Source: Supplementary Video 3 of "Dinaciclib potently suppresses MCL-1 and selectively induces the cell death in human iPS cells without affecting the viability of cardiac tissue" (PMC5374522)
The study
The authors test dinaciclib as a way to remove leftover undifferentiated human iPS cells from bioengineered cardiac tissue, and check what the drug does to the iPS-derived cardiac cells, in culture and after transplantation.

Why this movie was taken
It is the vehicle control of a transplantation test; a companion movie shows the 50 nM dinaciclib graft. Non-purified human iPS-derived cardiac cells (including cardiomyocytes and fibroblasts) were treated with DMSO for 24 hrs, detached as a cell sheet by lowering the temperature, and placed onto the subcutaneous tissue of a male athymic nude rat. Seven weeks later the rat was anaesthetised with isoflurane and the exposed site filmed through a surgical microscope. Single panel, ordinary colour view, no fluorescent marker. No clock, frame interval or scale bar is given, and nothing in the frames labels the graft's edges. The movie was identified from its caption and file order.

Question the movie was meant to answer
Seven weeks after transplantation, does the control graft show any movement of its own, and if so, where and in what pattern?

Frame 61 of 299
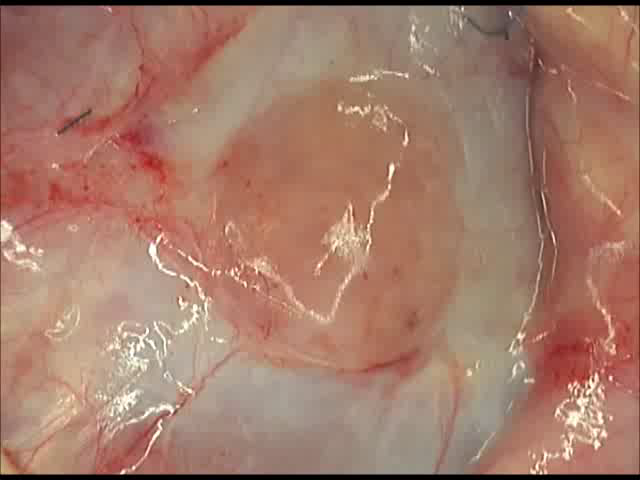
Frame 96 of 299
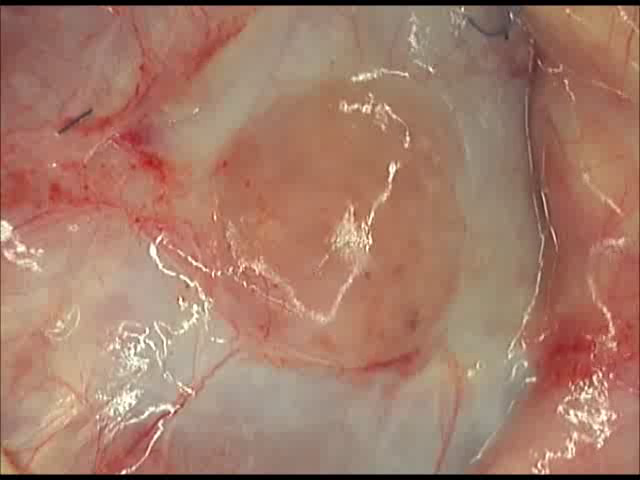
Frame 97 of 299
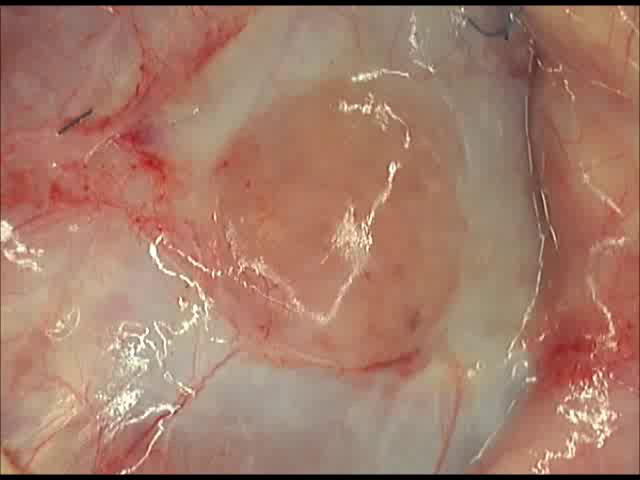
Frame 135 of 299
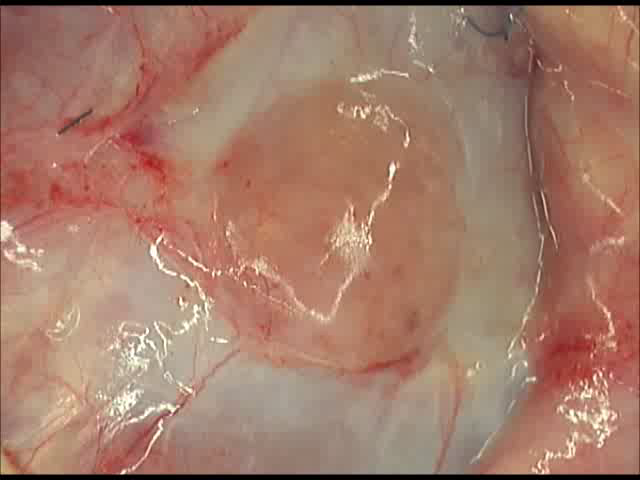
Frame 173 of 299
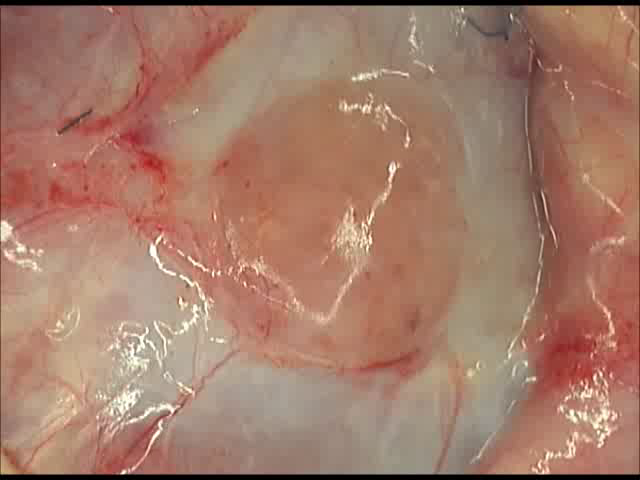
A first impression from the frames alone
The graft's leading region changes between beats and can reverse. Seen: in the second beats near frames 78, 147 and 265 the upper part deforms first and the centre follows seven or eight frames later, with the lower part last where it could be timed. In both beats near 182 and 196 the lower part and centre go first and the upper part follows by four to seven frames; at frame 188 the upper glint is broken up while the central one is already recovering. Inference: one fixed pacemaker or a passive tilt should repeat a single order. At least two sites may compete to pace the graft, or a wave may enter slow tissue from either end. Known from other work: fibroblasts can slow conduction between cardiomyocytes in culture. This goes beyond whether the graft beats: it suggests an engrafted sheet that is electrically divided after seven weeks.

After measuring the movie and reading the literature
Grafted heart sheet beats in reversing directions
Seven weeks after being placed under a rat's skin, one sheet of human stem-cell-derived heart cells twitched mostly in pairs of beats, and in three of ten timed beats the motion ran from its top edge to its centre while in two it ran the opposite way.

One test came out incomplete and comes first. The reader's refutation asks whether plain tissue, rather than reflections, shows the delays. Beside the centre it agrees in 9 of 9 beats. Near the top, tissue texture is too faint and compressed to follow, so the top is timed by reflections only and a passive pull there cannot be excluded.

The control graft does beat. The host gives two clocks in the same frame, breathing every 29.7 frames and a pulse every 5.6; the graft follows neither one-to-one and twitches mostly in pairs. At an inferred 30 frames per second the pulse would suit a rat, but no clock is given.

I timed ten windows along the reflections running from the top of the patch, down its right side, into the centre. In 3 of 10 beats the top leads the centre by 8.5-8.8 frames with a smooth gradient between. In 2 of 10 beats, both in one pair, the gradient is mirrored and the top lags by 5.7 and 7.0 frames. The other five have no clear end-to-end order: four nearly simultaneous, and one where both ends precede the middle. The lags survive changed thresholds, interpolated keyframes and removal of breathing, and the swap is visible in the frames. A single deformation seen at different angles would trace one loop; the loop reverses. I no longer claim a third, mid-strip origin, because its lead is close to measurement error.

In the companion treated graft, beats are single and 9 of 10 share one order, including all 4 free of breathing; the exception overlaps a breath. With one graft per condition this shows no drug effect.

What is seen is a reversal of motion order in one graft. Its cause is untested. Slow conduction entered from at least two ends is the likeliest reading. Competing pacemakers and an echo through an unseen part of the patch both fit. 'Electrically divided' goes too far, since timed regions answered every complete beat from B1 to E2, only later. Fibroblast slowing is known in culture but was not examined here.

The authors' legend says 'asynchronous beating' for both grafts; the text passages I read say only that beating persists, and Figures 5 and 6 do not show the graft. The nearest result maps beat-to-beat changes of activation in human ES-cardiomyocyte grafts in guinea pig hearts. What remains new is the setting, a subcutaneous sheet at seven weeks, and mirrored order within doublets, resting on four complete pairs in one animal.

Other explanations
1. Echo or re-entry through an unseen left or upper-left path as the source of second beats. For: the top re-fires after 11.3-11.9 frames in 3 of 4 complete pairs. Against: the left flank moves only with the centre, with no intermediate activation. Not excluded; about 30%, counted inside the 70%.

2. Passive pull on the upper surface by an unseen contracting area. A test needs upper tissue texture, which is unusable. Not excluded; about 20%. The simpler form, one shared deformation seen at different glint angles, is excluded: signed loop area is -0.37 to -0.39 in 3 of 3 top-first beats and +0.65, +0.22 in 2 of 2 centre-first beats.

3. Host breathing. D1 coincides with a breath, but D2 does not and has the same order; regression leaves D1 at 5.3 and D2 at 7.0. About 3% as sole cause. First beats fall near alternate breaths (R 0.78, nominal p 0.048, n = 5, not independent): a weak lead for stretch pacing.

4. Regional differences in excitation-contraction interval, as seen in culture. A fixed difference distorts delays but should not reverse order between beats. About 5%.

5. Codec: keyframe interpolation changes nothing. About 2%.

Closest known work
Nearest: PMC7523067 (opened). Human ES-cardiomyocyte grafts in injured guinea pig hearts, 2 weeks, optical mapping: all imaged grafts showed vectors opposite to host and/or activation patterns varying beat to beat, plus slow conduction. Same: activation pattern of a human graft changes between beats. What is left as new here: a subcutaneous sheet outside the heart at 7 weeks, and mirrored order within doublets, seen only as motion in one graft.

PMC4452796 (opened): rat monolayers, 1.3 sites on glass versus 2.8 on PDMS, and re-entry. Same: initiation site moves; differs: culture, rat.

PMC3123623 (opened): fibroblast links slow conduction and synchrony can be lost. Possible mechanism only.

PMC7511828 (opened): iPS-cardiomyocyte sheet in culture, one-way excitation, varied excitation-contraction intervals.

PMC4757885 (opened): same group, subcutaneous sheets beat at 1 week; no order analysis found.

PMC5371992 (opened): iPS-cardiac tubes on the vena cava beat at 54-58 per min independently of host; no reversal found.

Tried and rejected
Upper tissue texture tracking: unusable. A third, mid-chain origin: too close to error to keep. Breath-only motion: small residuals. Breath regression and keyframe interpolation: order unchanged. Host pulse: far too fast. Short preceding pause as cause of centre-first order: D1 and F1 both follow a pause of about 34-35 frames but only D1 is centre first. Reversal in Video 4: none in 4 of 4 clean beats; one breath-overlapped exception. My earlier figure of 12-13 frames for top re-firing was wrong; the chain windows give 11.3-11.9, and the larger upper-glint box about 13. Two searches for subcutaneous or ectopic graft reversal found nothing closer.

